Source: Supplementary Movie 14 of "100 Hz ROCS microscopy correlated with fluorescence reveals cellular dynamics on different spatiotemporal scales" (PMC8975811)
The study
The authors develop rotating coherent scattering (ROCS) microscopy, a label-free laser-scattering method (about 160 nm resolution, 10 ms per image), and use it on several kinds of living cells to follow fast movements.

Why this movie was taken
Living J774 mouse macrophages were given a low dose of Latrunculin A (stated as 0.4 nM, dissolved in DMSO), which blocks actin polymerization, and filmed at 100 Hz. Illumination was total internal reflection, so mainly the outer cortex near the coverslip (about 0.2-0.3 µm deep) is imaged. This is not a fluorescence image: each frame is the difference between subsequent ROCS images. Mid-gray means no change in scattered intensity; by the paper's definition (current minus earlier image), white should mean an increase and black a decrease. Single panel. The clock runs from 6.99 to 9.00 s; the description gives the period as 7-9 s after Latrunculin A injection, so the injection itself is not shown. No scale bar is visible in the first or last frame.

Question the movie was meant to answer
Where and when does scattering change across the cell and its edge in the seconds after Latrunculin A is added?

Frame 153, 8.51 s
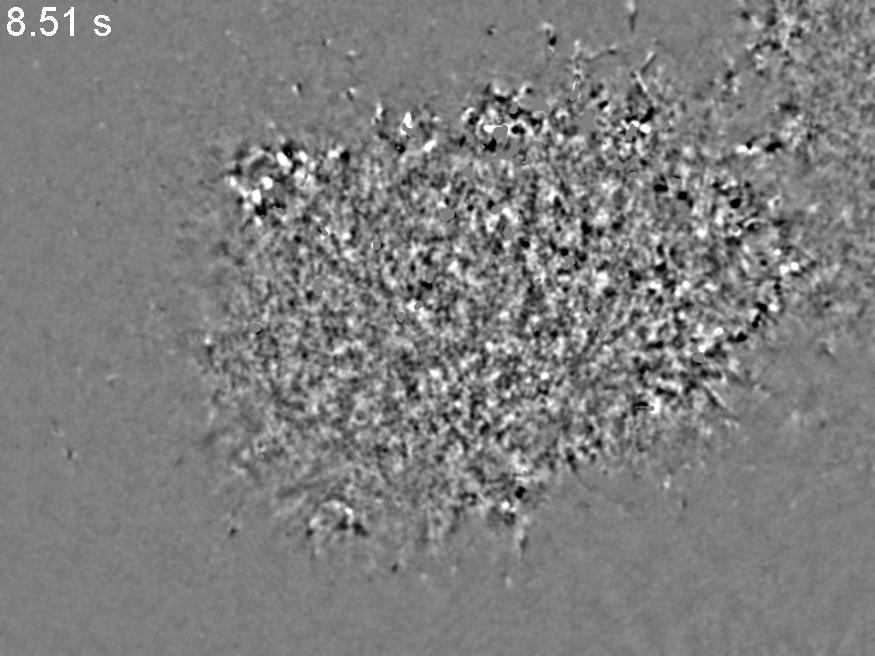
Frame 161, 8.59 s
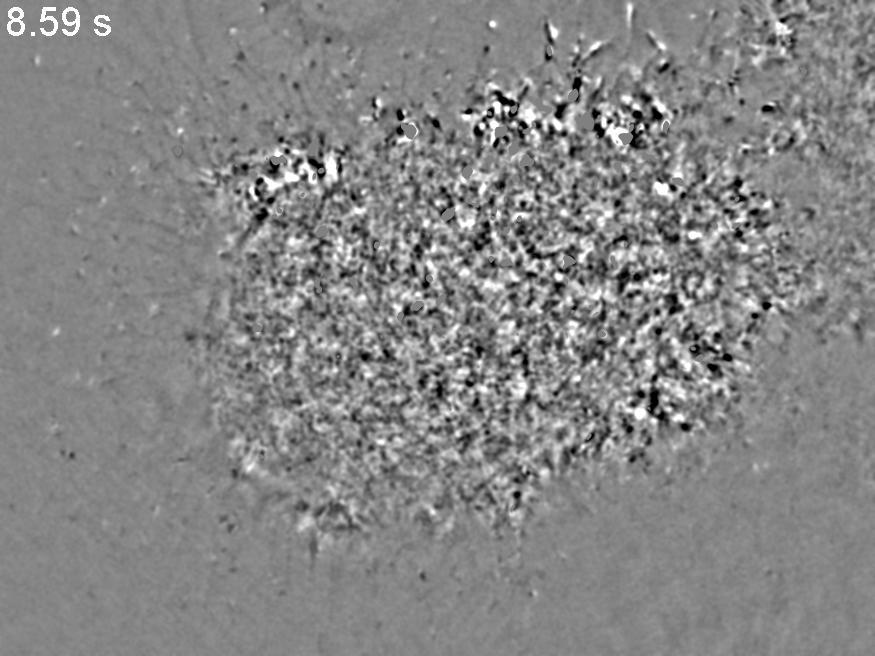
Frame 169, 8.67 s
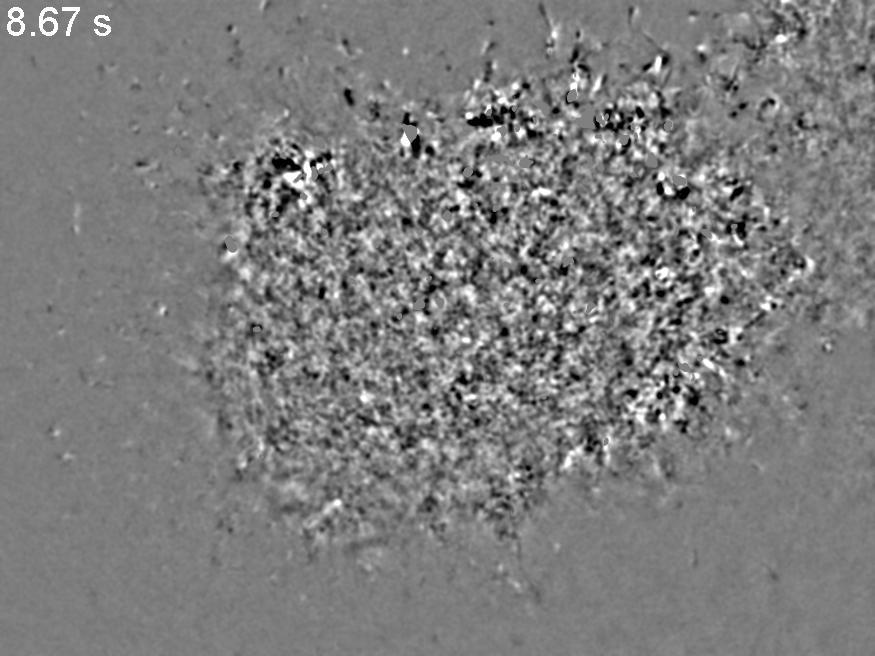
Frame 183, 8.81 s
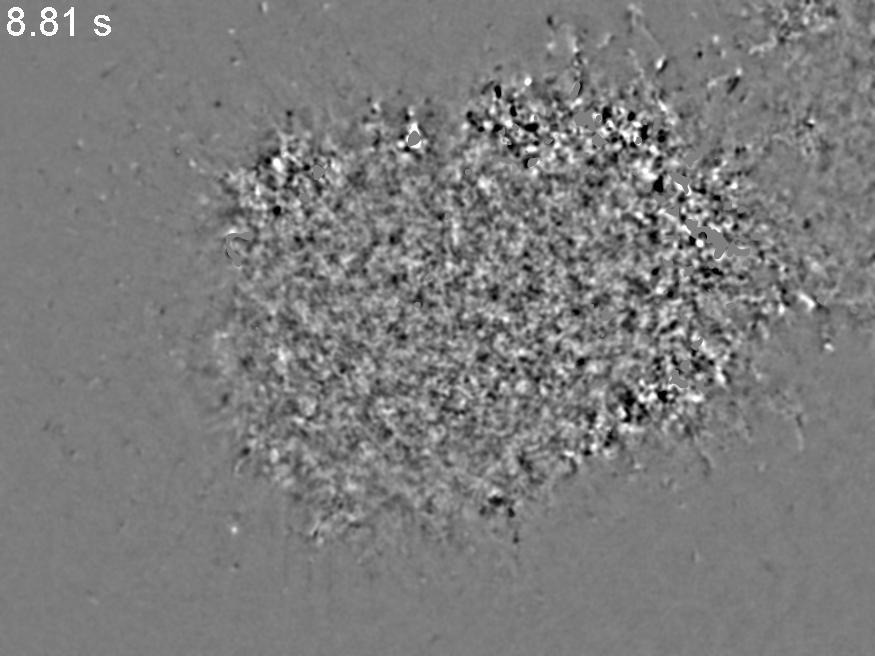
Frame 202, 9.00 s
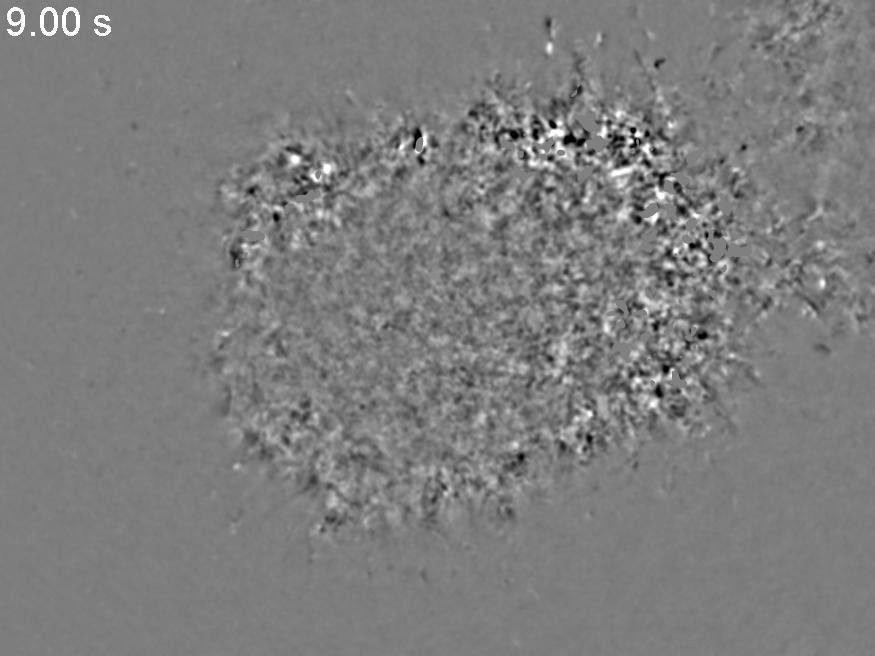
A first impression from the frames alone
Centre and rim become mechanically distinct, leaving a live rim around a muted centre. Early frames show flicker across the entire footprint. By frames 190-202 the centre is nearly smooth while a broad rim keeps strong gains and losses. Notes report that central scattering fell only about an eighth while flicker more than halved, so simple dimming or lift-off is an incomplete account. Inference: the rim may hold slack membrane, folds or a separate actin pool, while the centre is tensed, stuck to the glass or raised to a height where it scatters steadily.

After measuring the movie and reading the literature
Dosed macrophage: bright flickering rim, reshuffling centre
In one drug-dosed macrophage, strong flicker survives mainly around the edge, largely because the edge turned brighter, while the centre loses its fast jitter but keeps changing; the paper already plots the active-rim, quiet-centre pattern.

What cannot be tested here comes first: there is no height, tension or osmolarity measurement, and I did not register the centre's texture, so mechanism and cause remain open. The 100 Hz evidence is one cell and one event.

In the last fifth of a second, this macrophage does show what the first reader described: a rim that still flickers and a centre that looks almost smooth. A ring chosen on frames 187-194 and measured on 195-202 keeps its early flicker (45.8 to 47.7), while the deepest centre falls from 41 to 23.

Much of this contrast is brightness. In the raw images of the same cell (Movie 15), scattering in that ring rises from 114 to 197 as the edge pulls in, while the deep centre stays near 155. Divided by brightness, flicker falls to 0.53-0.66 of its start in every band, close to one of the reader's own refutation tests. The overall fall is uncertain by about 1.4-fold because the two movies' gains drift apart, alike in centre and outer cell.

Brightness is not the whole story. At matched brightness the outer excess grew from about 1.35 to 1.8 fold, and the outer top sector did not brighten. In the deep centre, successive differences stop cancelling (lag-1 correlation -0.36 to -0.04) and fast jitter falls about fivefold at constant brightness; in the ring it falls by about a seventh, or by half after normalising. Yet the centre is not still: its 200 ms texture correlation drops from 0.75 to 0.25. It becomes quieter than the edge later, by 9.8-10.6 s. This speaks against a tensed or glued centre at 9 s.

A second treated cell loses more relative flicker inside than at the edge over 16 s, but rises alike in both at its event; the one DMSO-only cell is flat. The trigger is open. At the same moment, light outside the cell disappears: an out-of-focus ring falls to 1-2% and isolated spots to about 10-20%, two of them without broadening. A local DMSO plume could do this; the flat control counts against it, though its injected fluid is not shown to have reached the field.

The pattern is in the source paper: Fig. 3d labels rim activity and low activity inside, and Supplementary Fig. S7b,e maps the whole cell, with a note that signal strength matters little. In this cell it seems to matter more. The finding is real but already plotted; what is left is a caution about its meaning.

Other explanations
1. Trigger is an osmotic/optical effect of a concentrated DMSO plume (about 35%; compatible with the explanation above; untested). For: in Movie 15 an out-of-focus ring outside the cell falls to 1-2% of its light and isolated bright spots outside the cell body to about 10-20% or lower, most of it within 0.5-0.7 s from 8.5 s; two of them shift about 1-1.5 px without broadening, which speaks against simple defocus; some cell regions brighten meanwhile, which speaks against loss of laser light. 0.4 nM is far below latrunculin's sub-micromolar actin affinity (established knowledge). In Movie 16 the LatA field drops abruptly near 2.24 s while the DMSO field shows no disturbance, so delivery to the field is not shown to be matched. Against: the authors report no visible effect of equal DMSO, and the 1 control cell is flat. Whether the spots are on the glass is not known.
2. Latrunculin-driven actin retraction, as the authors say (about 45%). For: the control. Against: dose and speed; the authors note 5 um/s is far above known rates.
3. Centre lifts off the glass (15%). Against: deep-centre brightness constant to 9.0 s. For: central brightness falls later, 106 to 65 by 10.2 s.
4. Centre tensed or stuck, rim slack (10%). Against: centre texture decorrelates faster at 9 s. For: centre quieter than edge after normalisation at 9.8-10.6 s. No height or tension data.
5. Pure display artefact (5%). The 1.4-fold gain shift is the same at centre and outer cell.
Percentages for 1 and 2 concern the trigger; 3-5 concern the pattern.

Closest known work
Nearest: PMC8975811 (source, opened): same cell, same active-rim/quiet-interior activity maps. Left as new: brightness division by region, the fast/persistent split, and the loss of light outside the cell, all in one cell.
PMC4964612 (ROCS 2016, opened): J774 cortex dynamics and activity maps from difference images; no latrunculin in the passages read.
PMC7614533 (opened): latrunculin B, apical membrane, bead readout; fluctuations rise almost sixfold over 15 min; 100-200 nM in its Fig. 6. Opposite sign, far slower.
PMC10787898 (opened in part): interference reflection maps of basal membrane fluctuation and tension in de-adhering HeLa cells; the method that would test the claim.
PMC6679407 (opened in part): cytosol reorganises within seconds of hyperosmotic shock and reverses; a loose analogue for rival 1.

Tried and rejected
First mask from flicker was too large and mixed rim with outside; there the right rim and centre lost flicker equally (0.62, 0.63). Replaced by a mask from Movie 15 intensity and by a ring chosen on independent frames. Removing the per-pixel mean within 8-frame windows did not change amplitudes. Defocus: two isolated spots dim without broadening. Saturation: too rare in Movie 14; in Movie 15 near-saturated pixels were left out of the band and texture measures. Part of the outer excess at matched brightness predates the event, but it grows. Not run: registration of centre texture, height, tension. Searches for DMSO refractive-index artefacts in TIR cell imaging found nothing direct.

